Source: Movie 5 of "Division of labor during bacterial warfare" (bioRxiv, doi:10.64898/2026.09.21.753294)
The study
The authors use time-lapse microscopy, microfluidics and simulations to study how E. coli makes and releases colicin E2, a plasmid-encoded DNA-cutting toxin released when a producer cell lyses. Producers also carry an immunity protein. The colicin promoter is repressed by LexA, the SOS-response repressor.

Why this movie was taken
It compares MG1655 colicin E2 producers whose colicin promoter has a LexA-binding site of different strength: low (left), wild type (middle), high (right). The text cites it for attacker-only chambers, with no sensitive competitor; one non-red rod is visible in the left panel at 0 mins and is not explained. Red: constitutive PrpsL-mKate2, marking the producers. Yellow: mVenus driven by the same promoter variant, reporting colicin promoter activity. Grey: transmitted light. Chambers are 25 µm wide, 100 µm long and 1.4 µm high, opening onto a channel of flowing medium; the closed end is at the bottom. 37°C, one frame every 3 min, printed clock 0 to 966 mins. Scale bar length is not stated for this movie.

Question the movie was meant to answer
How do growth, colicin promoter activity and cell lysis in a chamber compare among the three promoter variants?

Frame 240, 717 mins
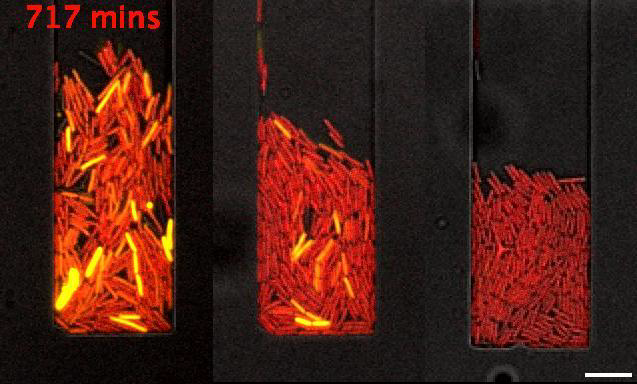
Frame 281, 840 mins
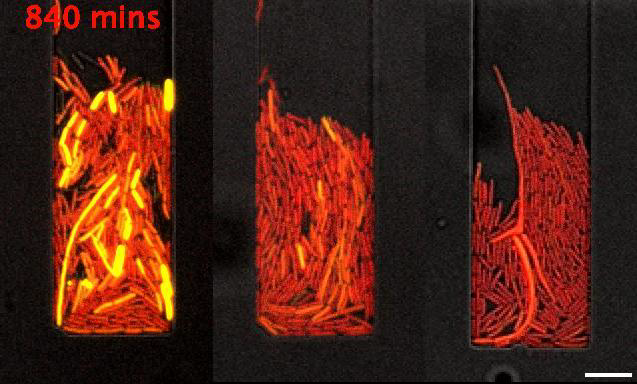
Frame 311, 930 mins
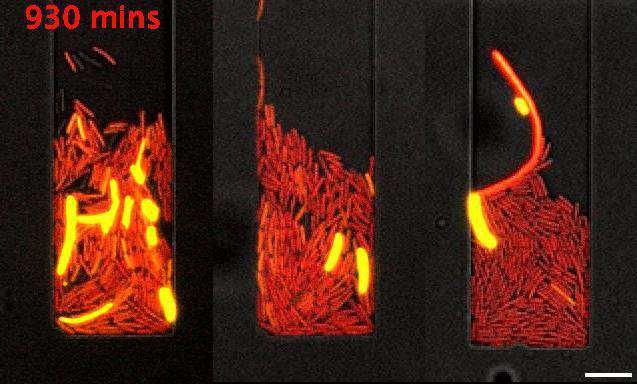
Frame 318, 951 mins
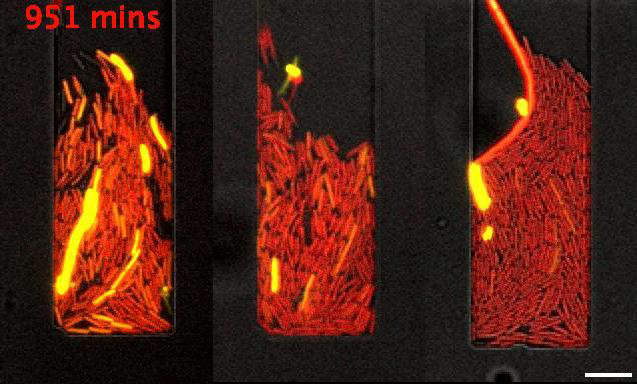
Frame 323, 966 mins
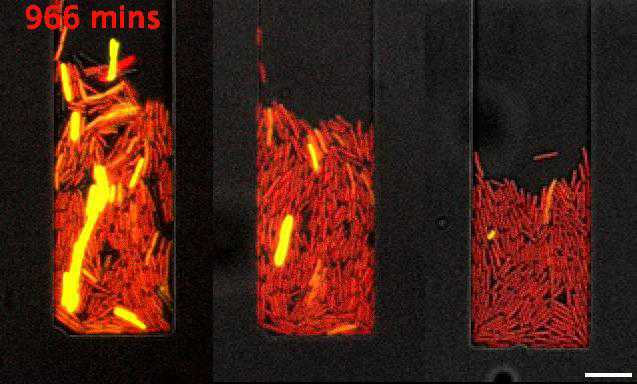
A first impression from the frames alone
A growing three-armed producer with almost no colicin promoter activity. Frames: a three-pointed mKate2-positive body is present by 717-744 mins. Its arms lengthen without a visible septum, the lower arm is freed by about 816 mins, and the arms reach roughly 30 µm with only weak mVenus. Established: branching in E. coli follows misplaced wall growth or disturbed division and polarity. Inference: this cell has a division or shape defect that is not a full SOS response, or has SOS in which tight LexA binding still silences the colicin promoter. The background does not predict branching.

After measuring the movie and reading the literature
A three-armed bacterium sheds filaments, then empties
In one chamber, one E. coli toxin producer grew as a three-armed cell for over four hours, pinched two filaments off one arm, and then lost its contents within three minutes while its toxin-promoter reporter was only weakly raised.

What cannot be tested comes first: this movie has no membrane, division, DNA or independent SOS marker, the birth of the branched cell is hidden in the pack, and there is one such cell in one chamber. Cause is therefore open.

The object is real. One red body with three arms is visible from about frames 221-224 (660-669 min), earlier than the first reader noted, and keeps an unbroken junction while neighbours flow past. That it is one cell rests mainly on an event the reader missed. Between frames 305 and 306 junction red falls from 255 to 147, with the stub, inner left arm and, less strongly, the long arm dimming too. The outer left segment, a freed filament and the whole chamber do not change. The body is gone in the next frame.

The claim of growth without septa fails. The lower arm shows a dip 2-3 um from the junction at frames 263-265 and is separate by 267. Its stub regrows from about 3 to 20 um and is detached by frame 286. So the junction stayed undivided while one arm shed two filaments. Arm lengths come from hand-placed end points, not all traces rise steadily, and the longest arm leaves the image after at least 34-37 um.

'Almost no promoter activity' holds early. Green minus blue on the body matches the pack up to frame 270, then rises to about 24-32 by frames 294-305, against 110-220 in cells selected as yellow. The simple green/red ratio was slightly above the pack earlier, with blue raised equally. The freed filament and outer left segment were more positive than the body, and one filament end turned fully yellow. These points weigh toward SOS; the late timing weighs toward a sporadic shape or division defect. I prefer the latter narrowly.

The cell emptied at a weak reporter level. The paper links lysis to very high reporter levels (Figs 2, S3) and scored chamber lysis by hand. Rupture of an abnormal giant cell is my first choice, programmed lysis remains possible, and display scaling prevents comparison with the paper's threshold.

The text searched and Figures 2, 6, S3, S8 and S9 do not report branching. No equivalent was seen in 4 other movies, of which only two could have shown one. Branching in division and wall mutants is reviewed in PMC5515816, and filament shedding and sudden lysis in PMC9233674. What remains is one well-recorded case of a known kind.

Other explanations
1) Three cells meeting at a point: about 4%. For: packed cells make Ys, and pixels are 0.2 um. Against: junction persists over 80 frames, is intact when exposed at the pack edge, and three arms dim together.
2) SOS filament, colicin promoter held down by tight LexA binding, with branching as a by-product: about 33%. For: blocked division, late reporter rise, yellow descendant. Against: Y visible long before any reporter rise; the same promoter can light fully (filament at frames 64-84, medians 187-207). Not excludable without a separate SOS reporter.
3) Damage from colicin released by the yellow cell that fades at the lower left corner in frames 207-212, just before the Y appears nearby: under 8%, one coincidence, immune producers.
4) Inherited shape mutation: under 8%; the freed filaments show no branch.
DEATH: rupture of an abnormal giant cell (about 50%); programmed colicin lysis at low concentration (about 35%); other (15%). For rupture: reporter about 30 against 188 (median, frame 207) in the one other high-strain cell measured while fading. For programmed lysis: reporter was rising, and a giant cell holds a large total amount. Comparison n = 1 against 1, so weak. Focus or lamp change is excluded by unchanged neighbours.

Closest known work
Nearest opened: PMC5515816 (branching passages read): Xanthomonas minC mutants branch, and it summarises branching of E. coli min mutants and PBP mutants, linked to misplaced FtsZ and inert peptidoglycan. Same: branched rods from disturbed division placement. Differs: mutants; here a single branch in an MG1655 producer.
PMC9233674 (passages read): uropathogenic E. coli filaments pinch off daughters asymmetrically, and some elongate then lyse suddenly. Same: shedding and sudden lysis. Differs: unbranched, after bladder-cell infection.
PMC4353708 (passages read): colicin E2 release governed by cel expression; no branching in the passages returned.
Abstracts only: PMC4601790 (Min patterns in flattened E. coli), PMC2994835 and PMC5292716 (heterogeneous colicin expression).
Left as new: one time-resolved record of a branch junction that stays undivided while one arm sheds two filaments.

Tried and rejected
Three touching cells (unlikely: arms dim together). Focus or lamp change at frame 306 (neighbours constant). H-shaped yellow object in the low chamber, frames 308-312, as a second branched cell (separates by 313). Movie 6 loops as branches (unresolvable). Growth without septa (two detachments). The brightness ramp along the long arm at frame 306 as a leak from the junction (neighbouring red cells touch the arm). Green 95-120 at the junction in frames 300-305 as local induction (a bright yellow cell lies close by). Comparison with the paper's numerical lysis threshold (impossible: display-scaled composite).

